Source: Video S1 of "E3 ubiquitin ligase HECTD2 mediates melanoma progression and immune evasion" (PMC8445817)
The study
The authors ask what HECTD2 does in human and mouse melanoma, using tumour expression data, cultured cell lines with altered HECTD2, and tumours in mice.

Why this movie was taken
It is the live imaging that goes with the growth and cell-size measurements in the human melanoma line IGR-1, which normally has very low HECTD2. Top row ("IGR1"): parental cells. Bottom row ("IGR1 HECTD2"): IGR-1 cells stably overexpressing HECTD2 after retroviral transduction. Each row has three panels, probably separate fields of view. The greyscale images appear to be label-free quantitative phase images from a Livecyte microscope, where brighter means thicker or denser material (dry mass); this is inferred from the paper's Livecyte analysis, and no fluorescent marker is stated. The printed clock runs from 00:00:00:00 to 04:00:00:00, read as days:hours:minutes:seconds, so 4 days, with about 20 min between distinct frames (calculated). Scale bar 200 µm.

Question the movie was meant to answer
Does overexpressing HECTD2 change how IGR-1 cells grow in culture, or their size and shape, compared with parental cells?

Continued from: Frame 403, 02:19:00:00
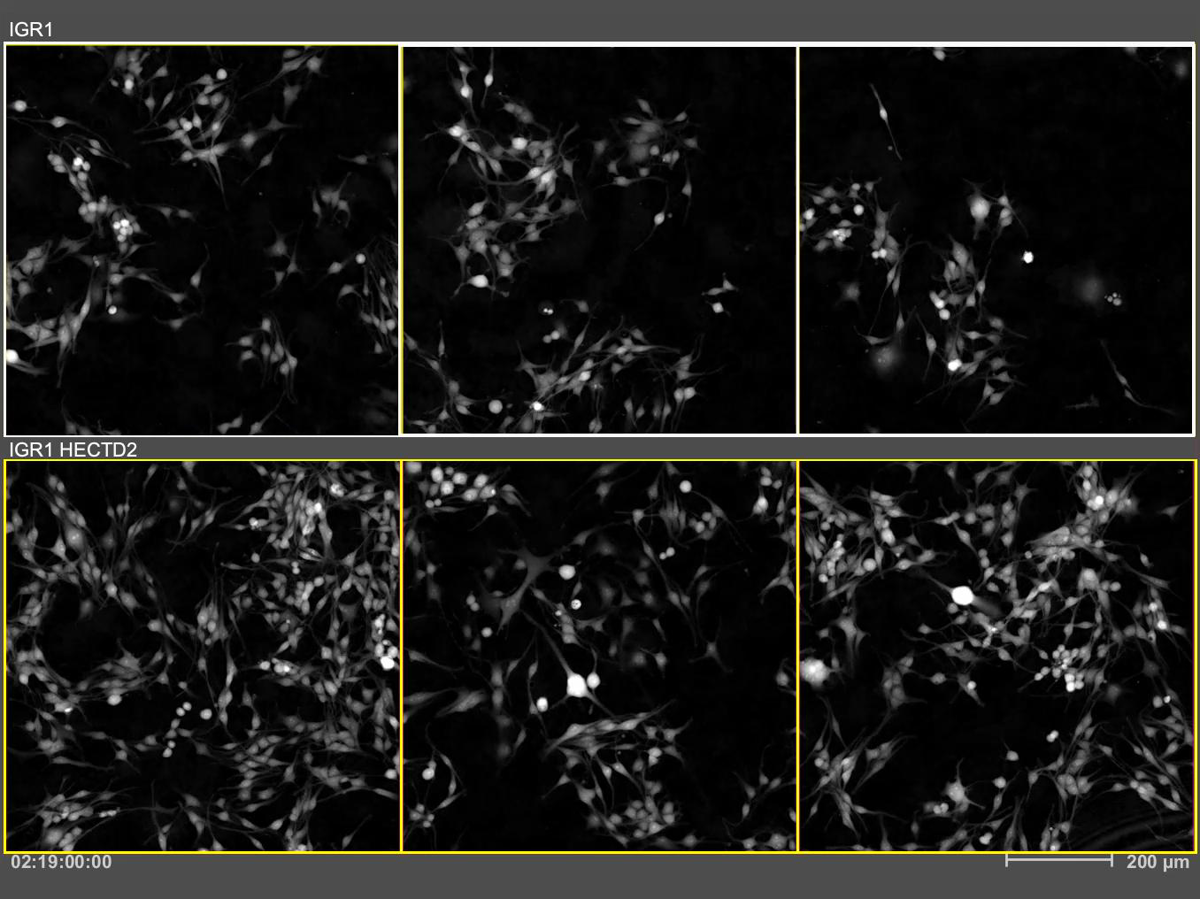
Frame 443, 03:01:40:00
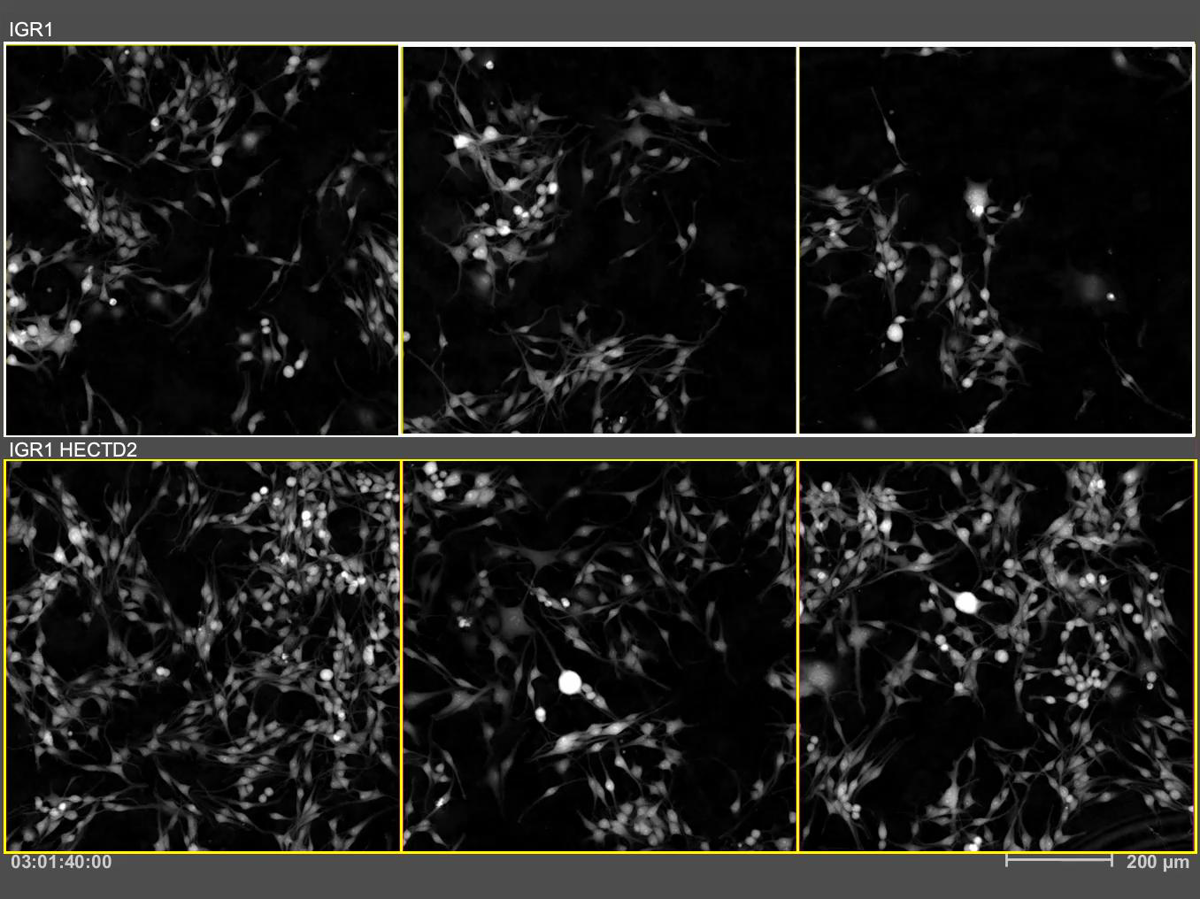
Both cultures are still cycling and respreading, and HECTD2 cells now form streams across their fields, yet they cover only about a half of two fields and a third of the other, so much substrate remains open. Parental round clusters have flattened into spindle groups, while new round cells appear in other parental islands, so division there has not visibly stalled. HECTD2 cells also round up in numbers inside their densest region, suggesting crowding has not yet stopped mitosis, although some may be loosely attached.

A second broad, flat parental cell contracts over several hours, then becomes a large sphere between about 73.3 and 73.7 h. This resembles the earlier giant that divided, so it is probably entering mitosis, but death is possible until daughters appear.

The two dense HECTD2 giants remain undivided; one rounds further yet keeps a long process, so it has not fully released its adhesions. Another bulky HECTD2 cell dims as it spreads, probably redistributing mass into a thinner sheet. Giants in both lines argue against a HECTD2-specific size change.

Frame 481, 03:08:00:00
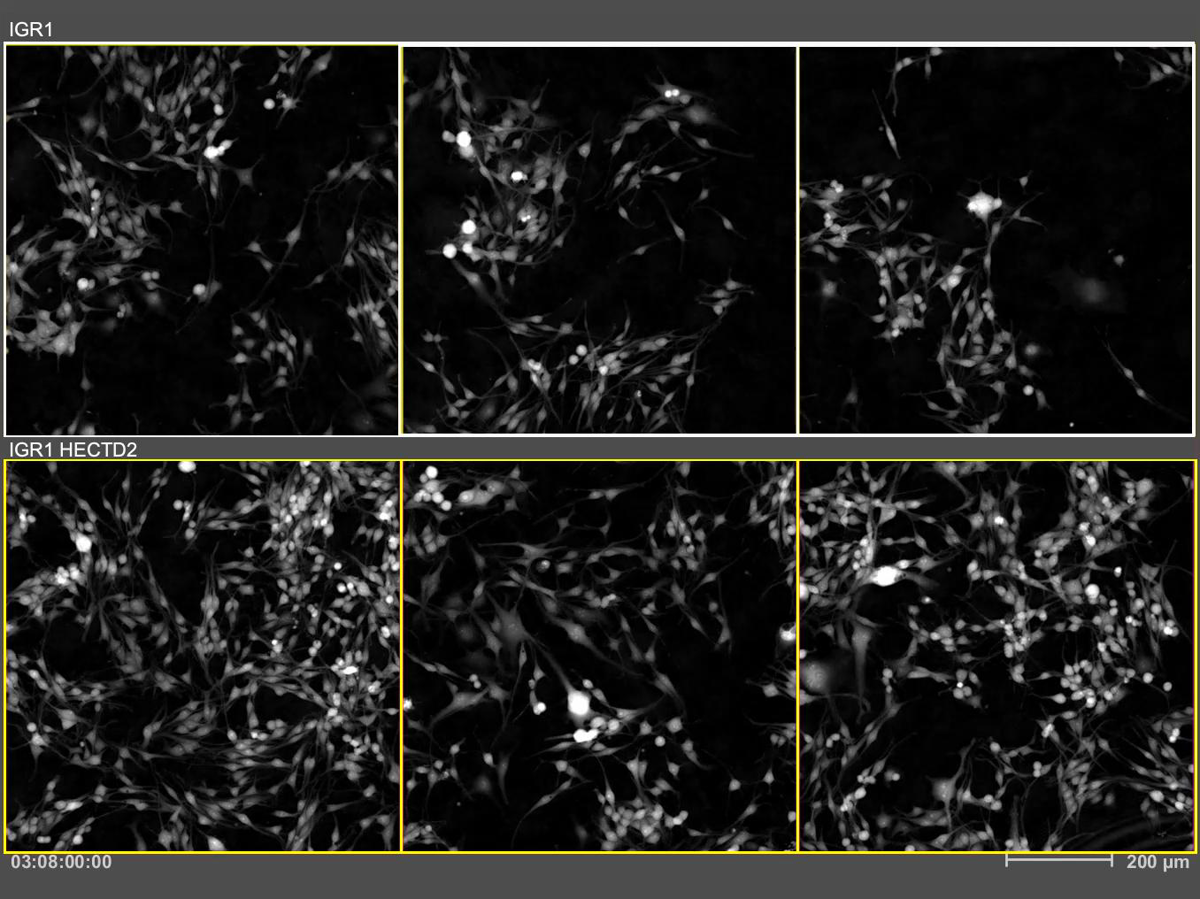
Both lines are still dividing and respreading. The second parental giant was indeed mitotic: its sphere breaks at about 75 h into several small round cells, and a patch of spread cells occupies that spot by 80 h. As with the first, this fits multipolar division of a polyploid cell, though neighbours could contribute. The first giant's products can divide again: one broad cell from its patch draws into a sphere at about 75.7 h, cleaves at 78 h and is respreading by 79–80 h, about 18 h after the giant itself cleaved. A giant can therefore leave offspring that keep cycling.

The two dense HECTD2 giants behave differently. One loses its processes and is a smooth sphere by about 76–77 h, then becomes irregular and lobed for some 20 min, and flattens and elongates as a single cell. It probably entered mitosis and failed to divide, as when it first formed. The other migrates while keeping a process and stretches into a bulky spindle by 79 h. Both are therefore probably living, adherent cells, arguing against death or permanent arrest in mitosis.

Elsewhere, HECTD2 cells remain densely networked, with many small round cells in chains and clusters. These could be recent daughters or cells with weakened adhesion, so rounding alone does not show faster cycling.

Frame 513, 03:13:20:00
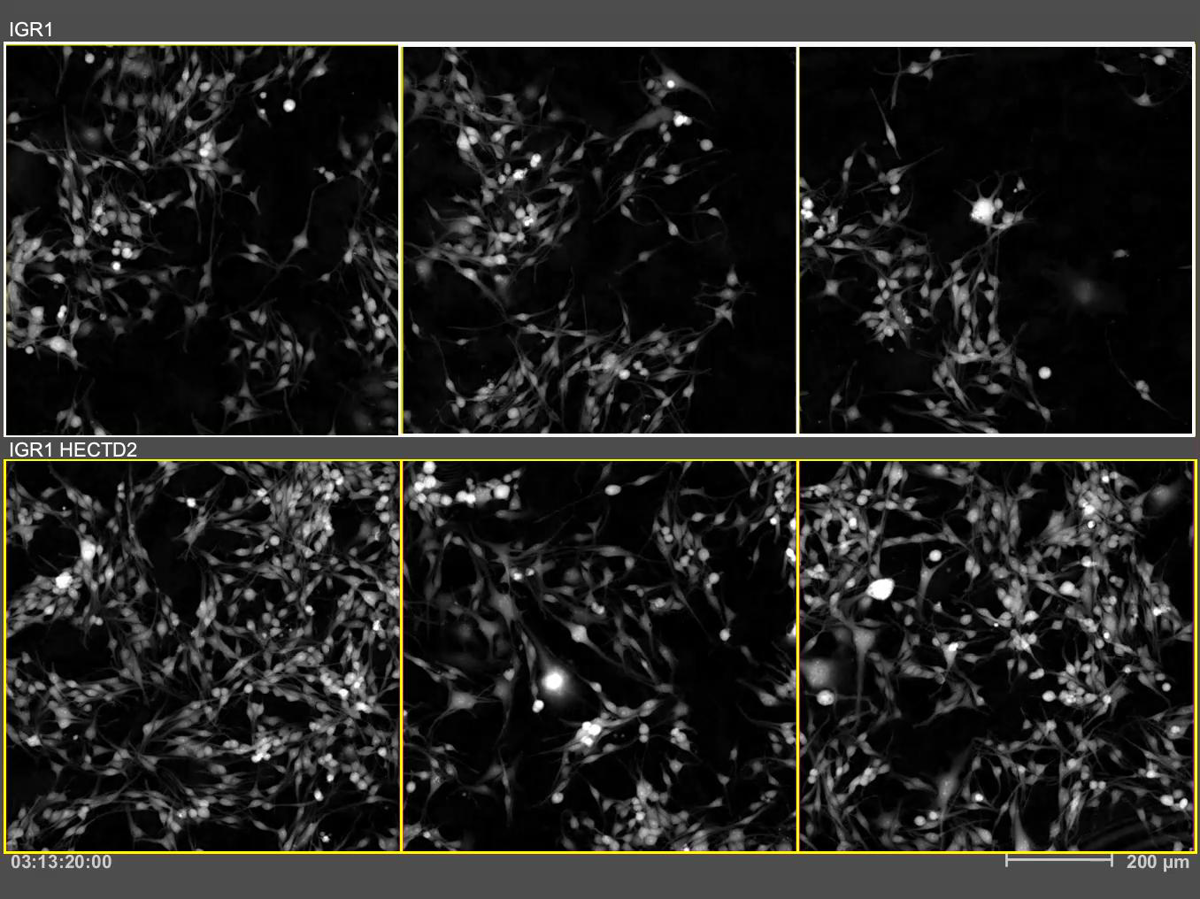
Cells in both lines keep rounding and respreading, and the HECTD2 cells tighten their network further while parental islands thicken beside open substrate. Many of the small round HECTD2 cells in chains flatten by about 82-83 h, so much of that rounding was reversible. This fits daughters re-forming adhesions after mitosis better than lasting detachment, though not every pair can be traced. Large, bright parental spheres in one island also give way to spread and smaller round cells between about 80 and 83 h, probably after division, while new spheres appear elsewhere. Neither line has visibly stopped cycling. The patch left by the second parental giant turns ragged at about 82.7 h, with small fragments among round cells and a pale, broad cell, so some of its products may be dying.

The two HECTD2 giants again produce no visible daughters. The bulky spindle draws into a compact oval by 85 h, and the other becomes a rounder, dense body with a hazy skirt, perhaps a thin spread margin or an optical halo. Their repeated shape changes suggest reversible contraction in living cells, although renewed entry into mitosis or eventual death remains possible. The parental giant whose lobes merged earlier is now dense, with radiating processes, so unusual bulk is still not specific to HECTD2.

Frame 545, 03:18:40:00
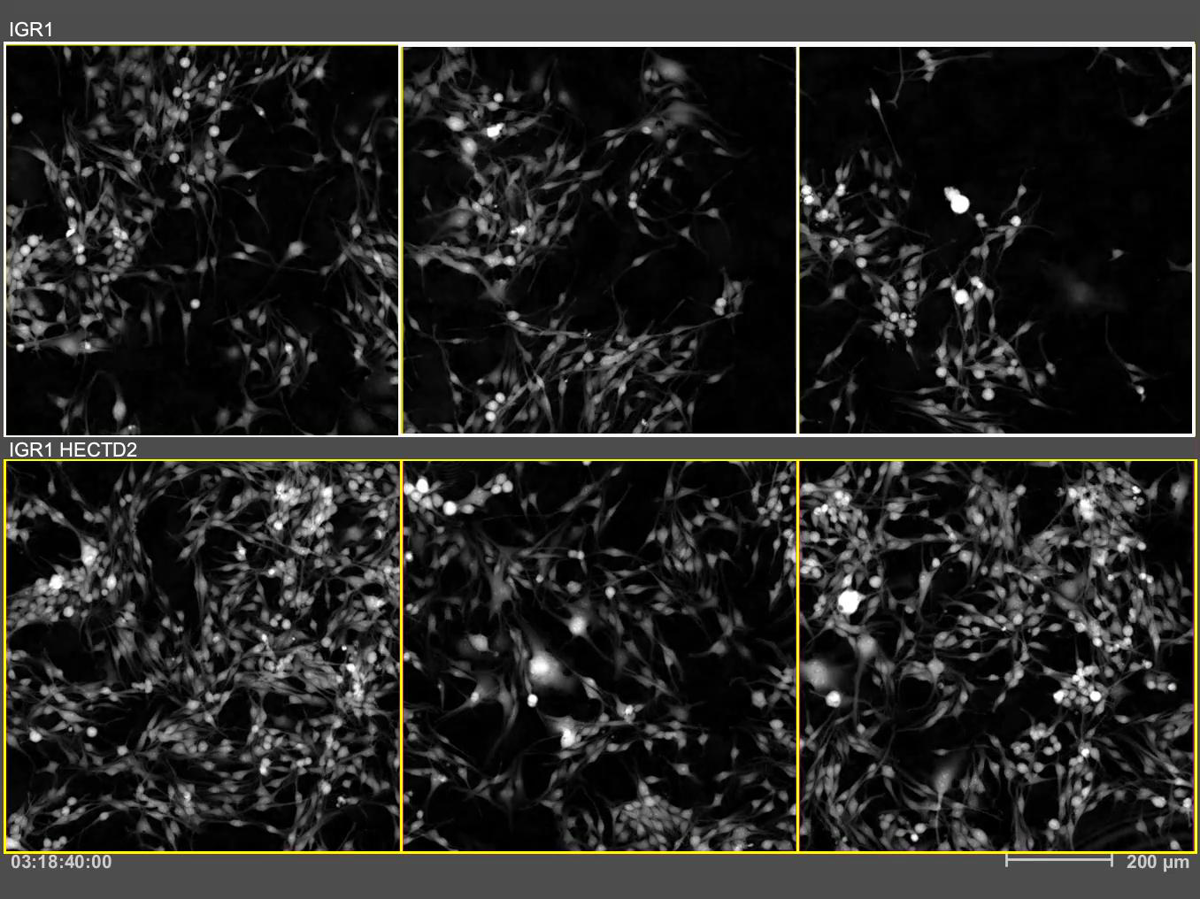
Both lines are still dividing and respreading, and the merged parental giant returns to mitosis. It withdraws its radiating processes and is a smooth sphere by about 88.5 h, about 32 h after its first, failed cleavage and with clearly more mass than then, so it went on growing in between. By about 89.7 h it has become a large sphere with smaller lobes attached. That fits a very unequal or multipolar division of a polyploid cell, but blebbing before death is also possible until the products respread. A smaller parental sphere is a pair by 86 h and soon flattens into its island, an ordinary division.

The HECTD2 giants remain undivided. One spreads again, its dense core giving way to a broader, thinner body, while the oval one rounds up. Some HECTD2 clusters have flattened as others gain round cells, so cycling has not visibly stopped despite crowding. The top chain in one field still holds many round cells, suggesting poor attachment there.

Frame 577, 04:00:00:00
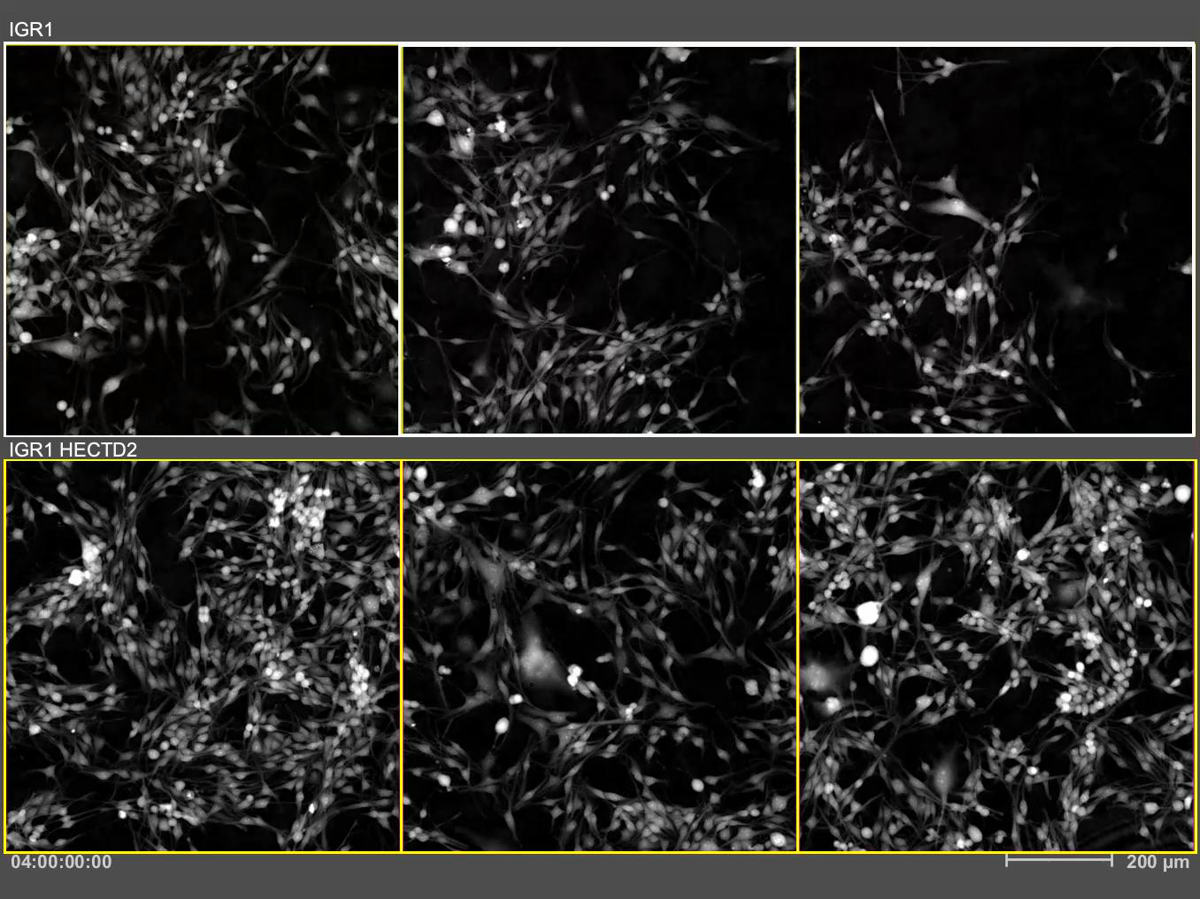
Both lines are still rounding, dividing and respreading at 4 days. HECTD2 cells cover about two thirds of their substrate and parental cells about two fifths, so both still border open gaps. Relative to their own starts, HECTD2 numbers are up roughly 8–9 fold and parental numbers roughly 6.5–7 fold, so HECTD2's net gain is larger but the difference is modest for three fields per line.

The lobed parental giant was not dying: from about 92.3 h it flattens, and by 96 h it looks like two branched cells, one much bulkier than the other, with a dark gap partly separating them. A very unequal division is therefore likeliest, although a remaining bridge or another re-merging cannot be excluded. The bulky product keeps a giant in the population.

Large HECTD2 cells can follow the same route as the parental giants. One sphere, round at about 92.5 h, breaks at about 94.5 h into a cluster of small round cells, probably its daughters. Two broad, flat HECTD2 cells contract into spheres by 95–96 h, probably entering mitosis, though the movie ends before any outcome. A dense giant beside one of them stays undivided. Giant cells occur in both lines, and crowding narrows many HECTD2 cells, so no HECTD2-specific size or shape change can be read.

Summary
IGR-1 cells grow by a repeated cycle: they gain mass while spread, loosen adhesions and round for mitosis, then respread as daughters, usually within hours. At 0 h both lines are sparse. By 24 h HECTD2 numbers have risen about 1.8-fold, while parental numbers are up only about a fifth although their summed mass has grown by about half. From 36 h parental cells also multiply steadily, and the HECTD2 lead stops widening after about 48 h. HECTD2 cells build streams and networks, parental cells islands; by 96 h these cover about two thirds and two fifths of their fields. Not every round cell is about to divide: some HECTD2 cells stay round for many hours before cleaving, and one granular parental cell condenses and probably dies. Giant cells arise in both lines, several after lobes that had begun to separate merge again. Some giants later cleave into several cells or very unequally; others round up or change shape without dividing.

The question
Partly. The movie supports greater net growth with HECTD2. By counts, HECTD2 starts about 1.4–1.5 fold ahead, is about 2.5-fold ahead at 42–48 h and 1.7–1.9 fold ahead at 96 h. In doublings, HECTD2 gains about 1.2–1.4 by 36 h against about 0.6 for parental cells, then about 1.7–1.9 against 2.1–2.2, so parental cells later grow at least as fast in proportion, though crowding and undercounting in dense areas may lower the HECTD2 figure. By summed mass the lead is smaller, about 1.6–1.8 fold at the start and 2.0–2.1 at 36 and 96 h. Net growth cannot separate faster cycling from better survival or attachment, and three fields per line with unequal seeding give little replication. The study's other movie, of HCmel31 cells, points the same way more strongly: in 48 h HECTD2 cells rise about 8-fold, against about 3-fold for both parental cells and a C743A mutant, presumably lacking the catalytic cysteine. Size and shape are not answered: mean mass per cell differs little and inconsistently, both lines make spindle, star-shaped and giant cells, and narrow late HECTD2 cells could reflect crowding. Properly segmented single cells with unclipped dry mass are needed.

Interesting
1. The HECTD2 lead arises mainly before about 42 h, when parental cells gain mass but divide little. HECTD2 might help cells re-enter the cycle sooner or survive plating, rather than shorten every cycle. Confidence is moderate for the timing, low for the cause. Matched seeding, lineage tracking from 0 h, a FUCCI cycle reporter and a death dye would separate these.

2. Failed cytokinesis seems to make giant cells in both lines: lobes merge at about 19 h and 50 h in HECTD2 cells and 62 h in a parental cell. The last giant rounds again at 88.5 h and probably divides unequally, and two other parental giants cleave into several cells at about 60 and 75 h. One product of the first of these cleaves again at 78 h. Such re-fusion, followed by multipolar division of the multinucleate cells, is known in other cultured cells (PMC4891019). I am confident of the merging, moderately of ploidy, since fusion with a neighbour is hard to exclude. Histone-H2B and membrane imaging with DNA-content measurement would test it.

3. Some parental cells seem not to divide while nearby islands expand: a lone spindle from about 14 h, when it separates from a blebbing, probably dying partner that is gone by 32 h, to 96 h, and a broad, very thin cell from 0 to 96 h. They may be slow-cycling or senescent. Confidence is moderate for the lack of division, low for the cause. Tracking followed by EdU, p21 and senescence-associated β-galactosidase staining would distinguish them.

